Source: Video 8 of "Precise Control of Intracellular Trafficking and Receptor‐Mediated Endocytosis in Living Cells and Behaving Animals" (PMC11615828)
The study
The authors build an inducible dimerization system meant to link chosen vesicles to cytoskeletal filaments in living cells. One partner (FKBP) is fused to a vesicle marker, the other (FRB) to a cytoskeleton-binding protein; rapamycin makes FKBP and FRB bind each other. They use it to ask how trafficking pathways respond.

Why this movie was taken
Most experiments anchor FRB to microtubules with EMTB; here a different microtubule-associated protein, MAPTau, is used. COS7 cells co-express CFP-FRB-MAPTau (blue, microtubules) and TGN38-mNeon-FKBP (green, post-Golgi vesicles) and are treated with 100 nM rapamycin during imaging; the time of addition is not stated in the legend. Left: whole cell, merged, with a white box. Middle: enlarged boxed region, green channel. Right: computed vesicle trajectories for that region; line colour probably codes mean speed, but no key is visible in the frames seen. One frame every 2.5 s; printed clock 0.0 to 177.5 s. Scale bar 10 µm.

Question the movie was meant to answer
With FRB anchored through MAPTau, does rapamycin change the movement of TGN38-labelled vesicles, and if so, how and when?

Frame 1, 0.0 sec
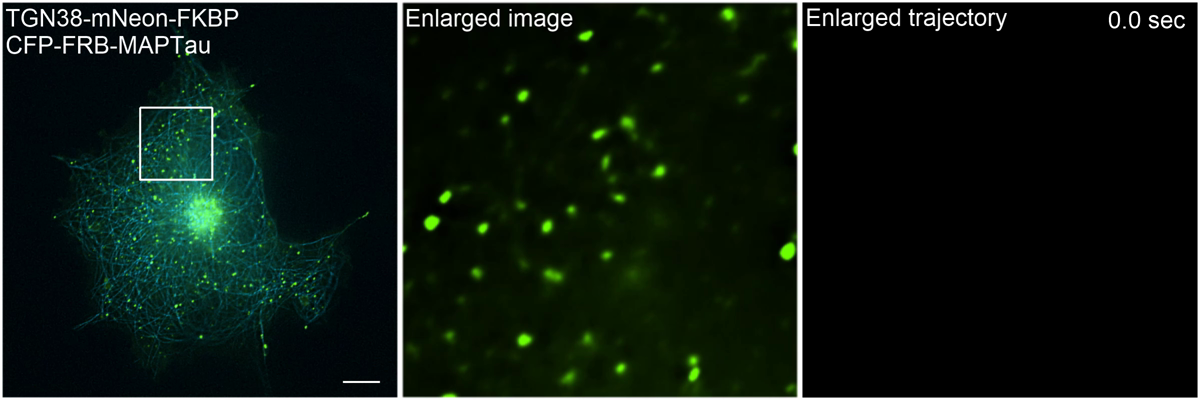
The COS7 cell is running its post-Golgi traffic along a microtubule network that now also carries one half of a chemical switch. TGN38 is a membrane protein that normally cycles between the trans-Golgi network and the cell surface, returning through endosomes. TGN38-mNeon-FKBP therefore marks both the dense cluster beside the presumed nucleus, most likely the Golgi/TGN, and the discrete carriers scattered out to the cell's tips. In other work, kinesins drive such carriers outward and dynein brings them back, with pauses and switches between tracks. CFP-FRB-MAPTau decorates long filaments that spread from the cell centre to the periphery, so the FRB anchor sits along the tracks themselves.

Rapamycin should bridge FKBP on the carriers to FRB on tau, and enough bridges could hold a carrier against its motors. Tau can itself impede motors, kinesin-1 especially, so baseline movement before dimerization is the essential comparison.

At this moment the carriers are separate puncta of varied brightness, some elongated or paired, perhaps tubular, touching or moving during exposure. Their dispersal suggests that delivery has been working, but one frame cannot show motion, and no trajectories have yet accumulated. Nothing here indicates whether rapamycin is already present.

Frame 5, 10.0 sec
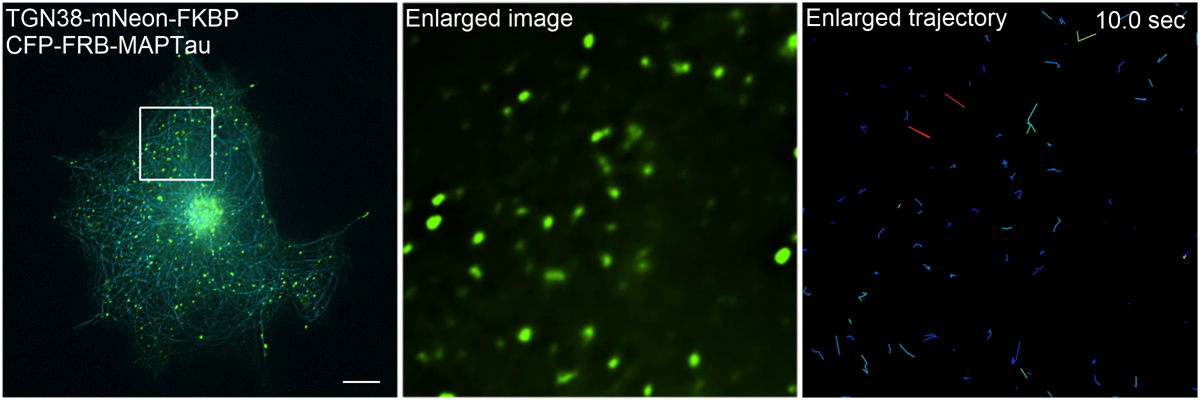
The post-Golgi carriers are moving, but unequally: most linger near where they were, while a few make runs of the kind motors produce. After 10 s most tracks are short and probably slow, whereas a few are straight and about 1 µm long. If those longer segments are single 2.5 s steps, they imply roughly 0.4-0.5 µm/s, within the range of microtubule motors, although wrong links between neighbouring puncta are possible in such brief tracks.

One carrier cluster stretches by 5 s and a compact punctum stands apart from it by 7.5 s, leaving a less bright, irregular remnant. That could be a motor pulling a carrier or tubule free, or two overlapping carriers separating; by 10 s its identity is lost among nearby puncta.

The slow majority could be pausing, crowded by overexpressed tau, or already tethered. Microtubules and the Golgi-like cluster look unchanged, and no shared slowdown appears, so this is best treated as a provisional baseline.

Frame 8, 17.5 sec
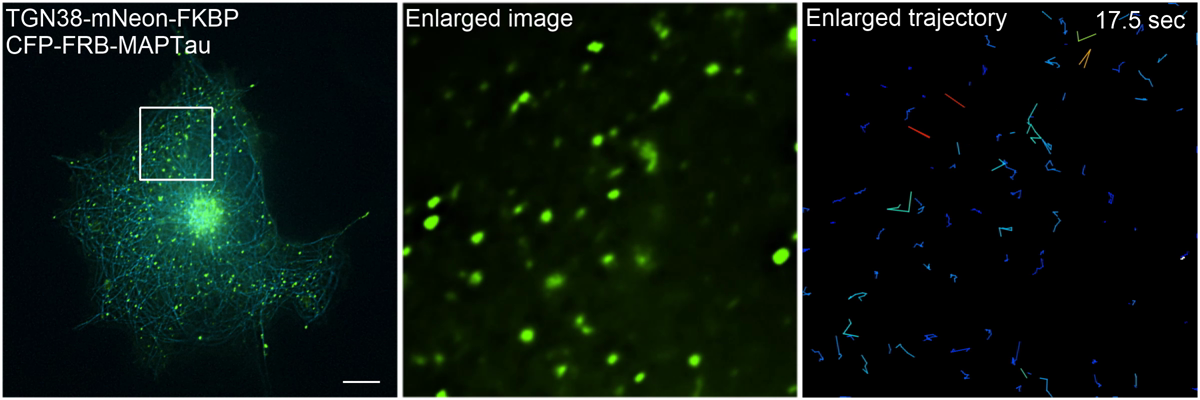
The post-Golgi carriers still show mixed behaviour, with most jittering in place while a few take micron-scale steps and then stop. Between 10 and 12.5 s, two neighbouring carriers give way to one elongated carrier lying 1-2 µm away. If one of them moved there, it travelled at about 0.6 µm/s, a plausible motor speed. The elongated carrier then barely shifts through 17.5 s. Such a stop could be an ordinary pause, a tau obstacle or a rapamycin tether.

Several new tracks double back sharply, which fits opposing kinesin and dynein activity or wrong links between neighbours. Nearby, the dim irregular cluster reshapes into an arc as an adjacent punctum draws up to it, while a bright carrier and its faint partner separate slightly. These could be tubule remodelling and fission, or merely carriers overlapping and parting.

New longer steps continue to appear and the microtubules look unchanged, so there is no clear population-wide arrest yet.

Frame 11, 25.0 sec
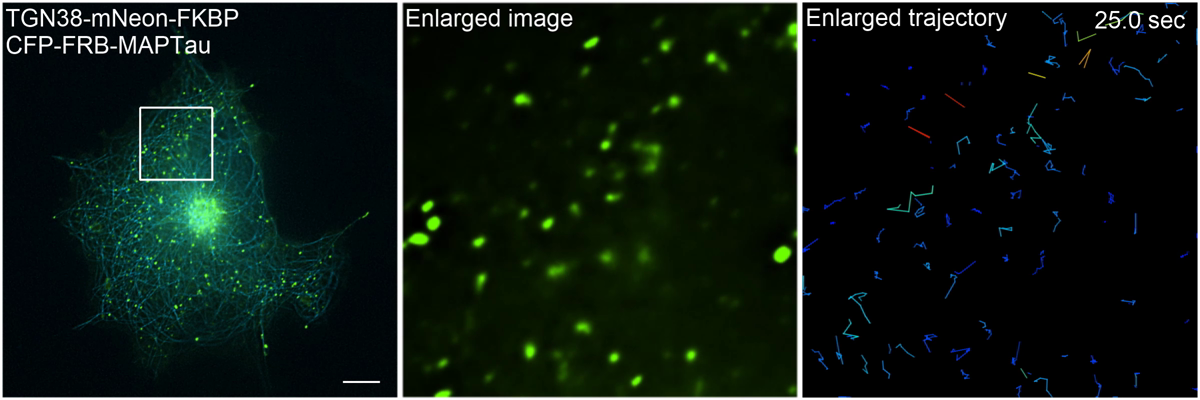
The post-Golgi carriers are still being moved actively, so any tethering to tau has not stopped the population. A large, bright carrier arrives beside a nearly stationary pair at 25 s, and the whole-cell view shows it coming: just outside the boxed region it travels about 0.8 µm outward by 20 s, then turns and covers about 1.3 and 1.5 µm in the next two intervals as it enters, roughly 0.5-0.6 µm/s. That is a motor-driven run with a change of direction, as switching microtubules or motors would give. One zigzag track gains a step of about 1 µm and then turns, suggesting another reversal, unless neighbours were mislinked.

Two touching carriers become one elongated body by 20 s and stay together through 25 s, which fits docking, fusion or simple overlap. Another, two-lobed at 20-22.5 s, is compact and turned roughly a right angle by 25 s, perhaps pivoting at a microtubule crossing or losing its partner. The arc-shaped cluster keeps changing outline without clearly releasing a carrier.

Most carriers still only jitter, as they did earlier, so their slowness alone does not show that rapamycin has acted.

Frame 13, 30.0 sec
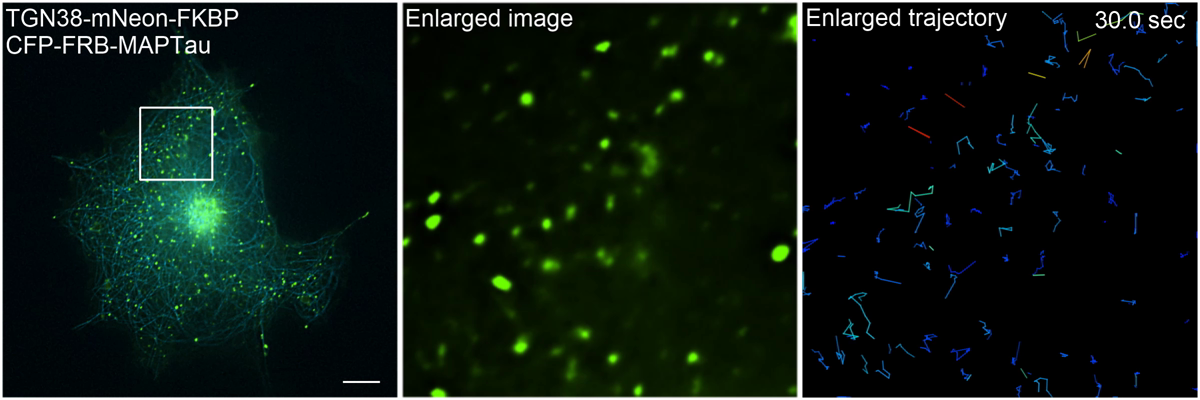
Long-range transport of post-Golgi carriers is still working, most clearly for the large carrier that entered the boxed region at 25 s. It runs about 1.6 µm and then about 3 µm in successive intervals, roughly 0.6 rising to 1.2 µm/s, heading broadly toward the Golgi-like cluster and elongated along its path. If microtubule minus ends lie near that cluster, dynein is the likely motor, and any rapamycin bridges to tau are too few to hold this carrier. In other work tau blocks kinesin-1 but hardly affects dynein (PMC5902456), so a fast inward run on tau-decorated tracks is plausible.

It ends where a dimmer elongated carrier had sat, and that carrier is no longer distinct; overlap, contact or departure could explain this. The new track there appears to join the two carriers, so the trajectory panel probably understates the fast run.

A smaller carrier shifts about 1 µm by 27.5 s and then halts, while most others only jitter. The population remains mixed, without a shared arrest.

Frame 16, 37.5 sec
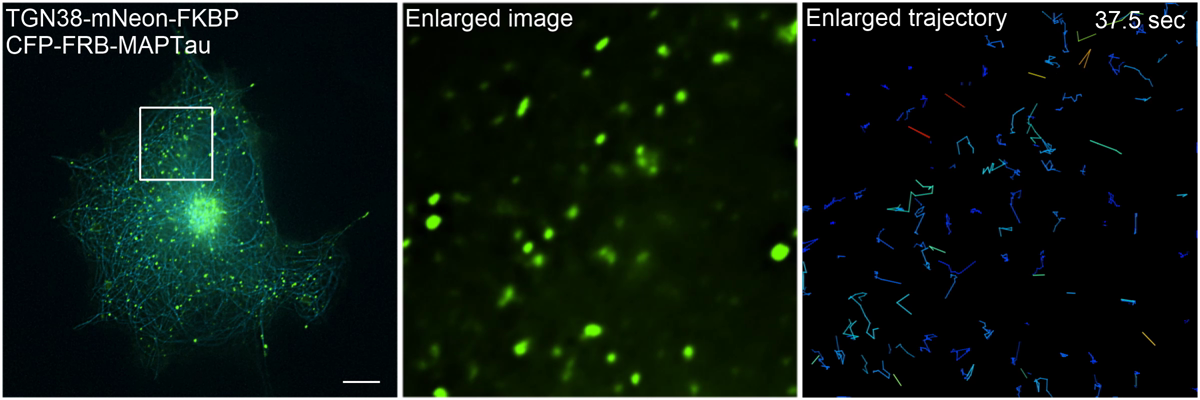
Long-range, motor-driven transport of post-Golgi carriers persists, so dimerization, if it has begun, has not immobilised them all. The large fast carrier was only passing through its 30 s position: it lies about 3.5 µm further on by 35 s and another 1.6 µm by 37.5 s, still broadly toward the Golgi-like cluster. The image stamped 32.5 s repeats the one at 30 s, so the carrier did not pause there, and the long step means anything from 0.7 to 1.4 µm/s. Dynein remains the likely motor, and such persistence argues against firm tethering to tau. A dim, bent carrier near the place it left could be the one it obscured, although a neighbour moving or refocusing is possible.

A smaller bright carrier shifts about 0.9 µm by 35 s and then about 1.9 µm in 2.5 s, stopping beside a carrier that was two-lobed at 35 s. The new pair could suggest fission, but arrival better explains the empty starting place.

The arc-shaped cluster now resolves into several brighter puncta, perhaps tubules remodelling or vesicles regrouping. Most other carriers still jitter, so behaviour remains mixed.

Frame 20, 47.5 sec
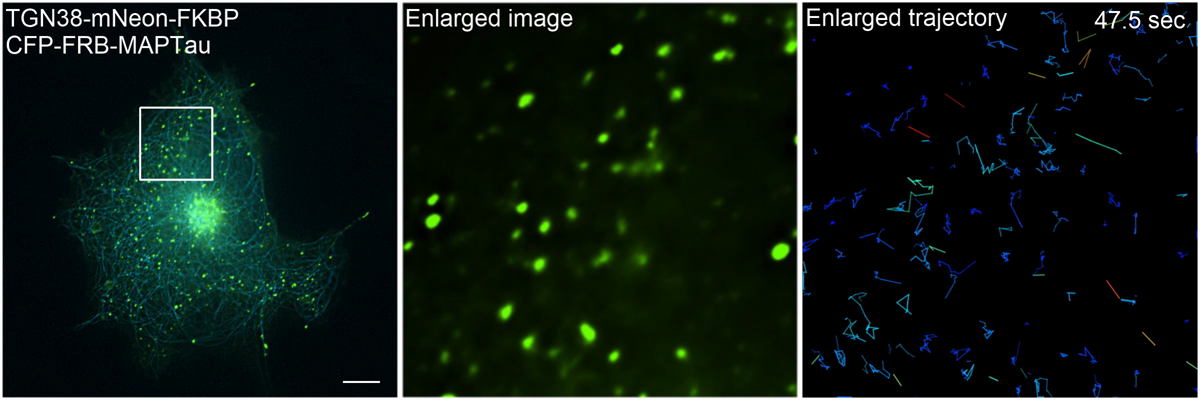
Post-Golgi transport is still mixed, but its fastest carrier has now stalled. What appears to be the large runner shifts only about 0.3 µm toward its rear over 10 s while turning from crosswise to oblique. An early rapamycin bridge to tau could hold it, as could an ordinary pause or a microtubule crossing.

Motor-driven movement continues elsewhere. A smaller bright carrier slides past a dim neighbour, the two forming one tailed body at 40 s and separate puncta by 42.5 s, so this was probably passage rather than fusion. It covers about 2 µm in 7.5 s, slowing from roughly 0.4 to 0.2 µm/s, then halts by 47.5 s. Its path leads away from the Golgi-like cluster, so a kinesin is the likely motor.

The punctate cluster stays compact until 42.5 s, then opens into an L-shaped chain, as if motors were drawing tubules or linked vesicles along crossing microtubules. Most other carriers still jitter, so two stops do not establish a population-wide arrest.

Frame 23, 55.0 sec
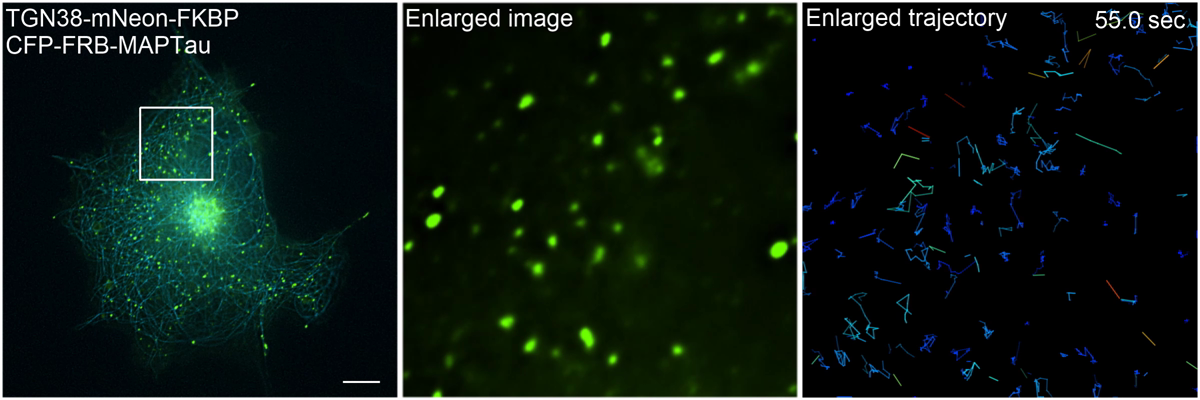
Motor-driven transport and arrest still coexist among the post-Golgi carriers, so tau tethering, if it has begun, remains incomplete. A bright carrier that had barely moved through 50 s has a dimmer companion beside it by 52.5 s. The pair then appears to travel about 1.7 µm together in 2.5 s, roughly 0.7 µm/s along its own long axis, dimming and leaving a faint trail. A motor pulling a tubule or linked vesicles would fit, and the new fast track there supports a real run. Partial defocus could explain the dimming.

The large runner, by contrast, remains parked, lengthening its stall to about 15 s. It still pivots, as a locally held carrier can, but a tether cannot be distinguished from a long pause.

The L-shaped chain folds back into a compact cluster while one end punctum stays apart and fades, suggesting reversible stretching or regrouping rather than progressive dispersal. Most other carriers only jitter, and the microtubules look unchanged, so no population-wide switch is evident.

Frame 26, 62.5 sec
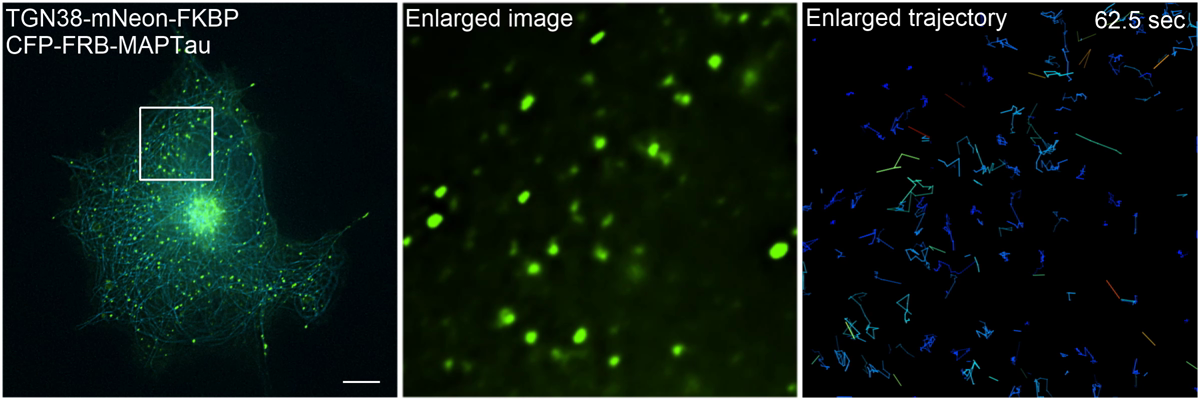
Post-Golgi transport continues at its usual uneven pace, although in this interval the bright carriers mainly rock, turn or change outline and none makes a clear long run. A typical bright carrier still shifts about 0.12 µm every 2.5 s, as it did earlier, so the missing runs are better read as chance than as tethering.

The large carrier parked near the Golgi-facing side of the boxed region draws in a curved tail, rounds up and swings its long axis while shifting only about 0.5 µm. A dim, tailed carrier in the middle reorients and compacts almost in place. Pivoting without travel fits attachment at one point, as stalled or opposed motors would give. The carrier that ran by 55 s stays about where it stopped and spreads into a fainter streak, so it has probably sunk out of focus.

One faint carrier appears to shift about 1 µm by 57.5 s and then lingers, and new micron-scale track segments involve dim puncta, where mislinking is most likely. Local regrouping continues: a bright punctum creeps about 0.4 µm toward the diffuse cluster, part of which sharpens into a partner, while another carrier broadens into several lobes, perhaps vesicles gathering or a tubule remodelling.

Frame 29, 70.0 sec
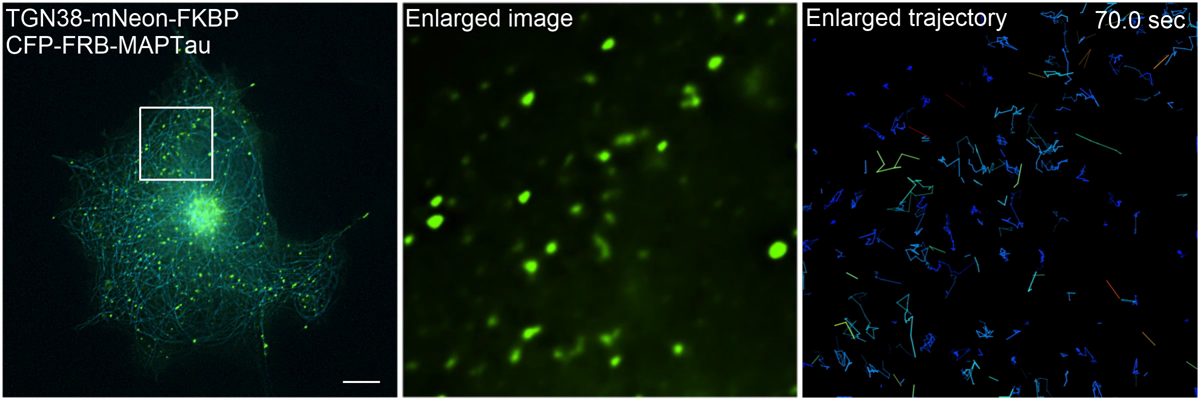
The post-Golgi carriers are being pulled and divided as actively as at any time so far, with about a quarter of the bright ones stepping more than 0.3 µm in 2.5 s. On the Golgi-facing side, one carrier extends a tail by 65 s. By 67.5 s it has given way to a dim punctum near the tail's position and a brighter one about 1 µm off, beside a neighbour. By 70 s the brighter one has most likely moved about 1.1 µm on toward the Golgi-facing edge, where a body of similar brightness appears in a formerly empty place, while the neighbour only stretches a tail. A motor pulling out a tubule, fission, and then departure of one product fits this sequence; overlapping vesicles separating is the alternative.

The large, long-parked carrier nearby creeps about 1.2 µm in 7.5 s, stretching and dimming into a forked shape, perhaps pulled along two microtubules or drifting out of focus. Elsewhere a faint elongated body draws away from a bright, almost stationary carrier, while another swings back and forth by under 1 µm, as opposing motors could produce.

Several others barely shift. This mixture of held and moving carriers resembles the earlier behaviour and gives no sign of arrest.

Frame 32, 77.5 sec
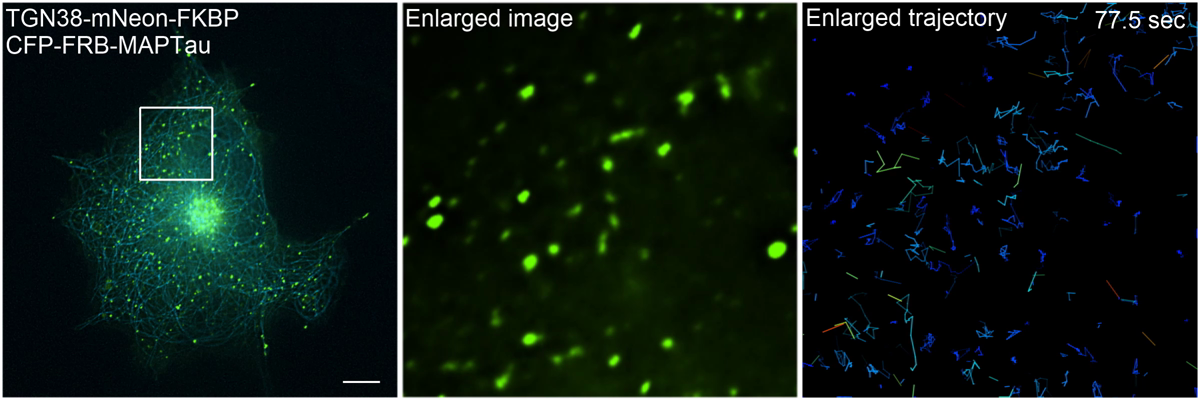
Slow, directed creep and local reshaping dominate the brighter post-Golgi carriers in this interval, while many others stay almost fixed. One bright carrier near the box's peripheral edge advances about 1.4 µm in 7.5 s, turning into line with its path and slowing at the end. At roughly 0.2 µm/s, that is sustained displacement rather than jitter, so motors probably still pull it, perhaps past tau obstacles.

Another carrier moves about 1.2 µm broadly toward the Golgi-like cluster while stretching into two dimmer lobes. Its multilobed neighbour elongates, shows a separate punctum at 75 s, then becomes compact with a tail; this brief separation favours reversible stretching or overlap over completed fission.

On the Golgi-facing side, the carrier that grew a tail by 70 s keeps its place, and the probable fission product beside it creeps on by about 0.35 µm per interval through 75 s. The large carrier that had become forked is gone by 72.5 s, through rapid departure or defocus. Typical steps, about 0.11 µm per 2.5 s, are close to those seen before, so transport is uneven but not clearly slower.

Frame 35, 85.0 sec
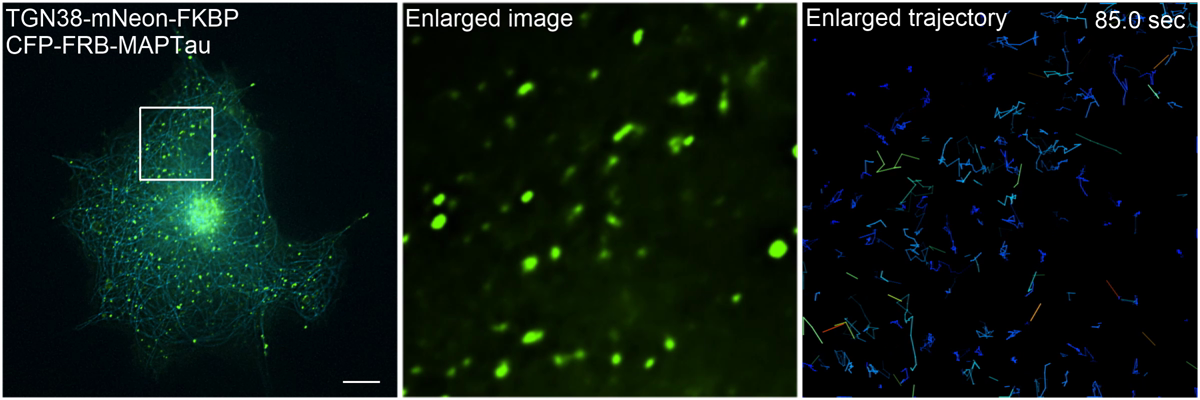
Long-range outward transport is still possible while most bright post-Golgi carriers stay in place and reshape. A small carrier enters from the Golgi-facing edge of the boxed region and, if it is one object, runs about 2.2 µm by 82.5 s and 1.6 µm more by 85 s, 0.65-0.9 µm/s away from the Golgi-like cluster, so a kinesin is the likely motor. Few carriers lie along its route, which makes a wrong link unlikely. Another small carrier on the same side creeps outward about 1.1 µm, most of it before 82.5 s.

Elsewhere the activity is local pulling. A bright carrier barely shifts until 80 s, then advances about 0.8 µm by 82.5 s and another 0.4 µm by 85 s, leaving a dimmer, lobed companion behind. A motor drawing one vesicle or tubule away from a more firmly held partner would fit, although overlapping carriers could simply be parting. Its two-lobed neighbour gathers into a short, brighter rod by 80 s and then holds its place and angle, as a tubule aligned on a microtubule might. A multilobed carrier nearby extends and withdraws projections without travelling.

Typical steps remain about 0.1 µm per 2.5 s, within the earlier range, so there is still no sign of a population-wide arrest.

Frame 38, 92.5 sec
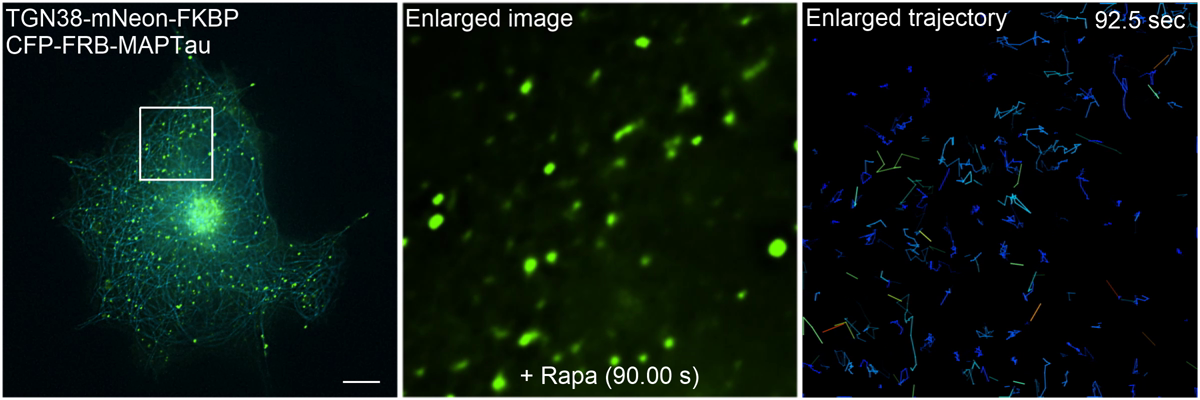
Rapamycin enters the experiment only now, marked as added at 90 s. Everything up to then was baseline, so the earlier stalls, which I offered as possible rapamycin tethering, must come from ordinary pauses, tau obstruction or crowding. That baseline was steady: runs were sporadic, but the typical carrier moved as much in the last 45 s before addition as in the first 45 s.

Up to the addition, motors are still pulling some post-Golgi carriers. One bright carrier travels about 0.7 and then 0.9 µm in successive intervals, roughly 0.3-0.35 µm/s, broadly away from the Golgi-like cluster, so kinesin is a plausible motor. It advances only about 0.25 µm by 92.5 s, but such slowing also occurred without the drug. The small carrier that had run outward by 85 s now lingers. Several bright neighbours were already almost fixed, while a lobed carrier splits into two puncta, perhaps by fission or the parting of overlapping vesicles.

Rapamycin must still diffuse into the cell and bridge enough FKBP to FRB to resist the motors, so 2.5 s is probably too early for an effect. The test is whether the remaining mobile carriers, and the jitter of the rest, now stop.

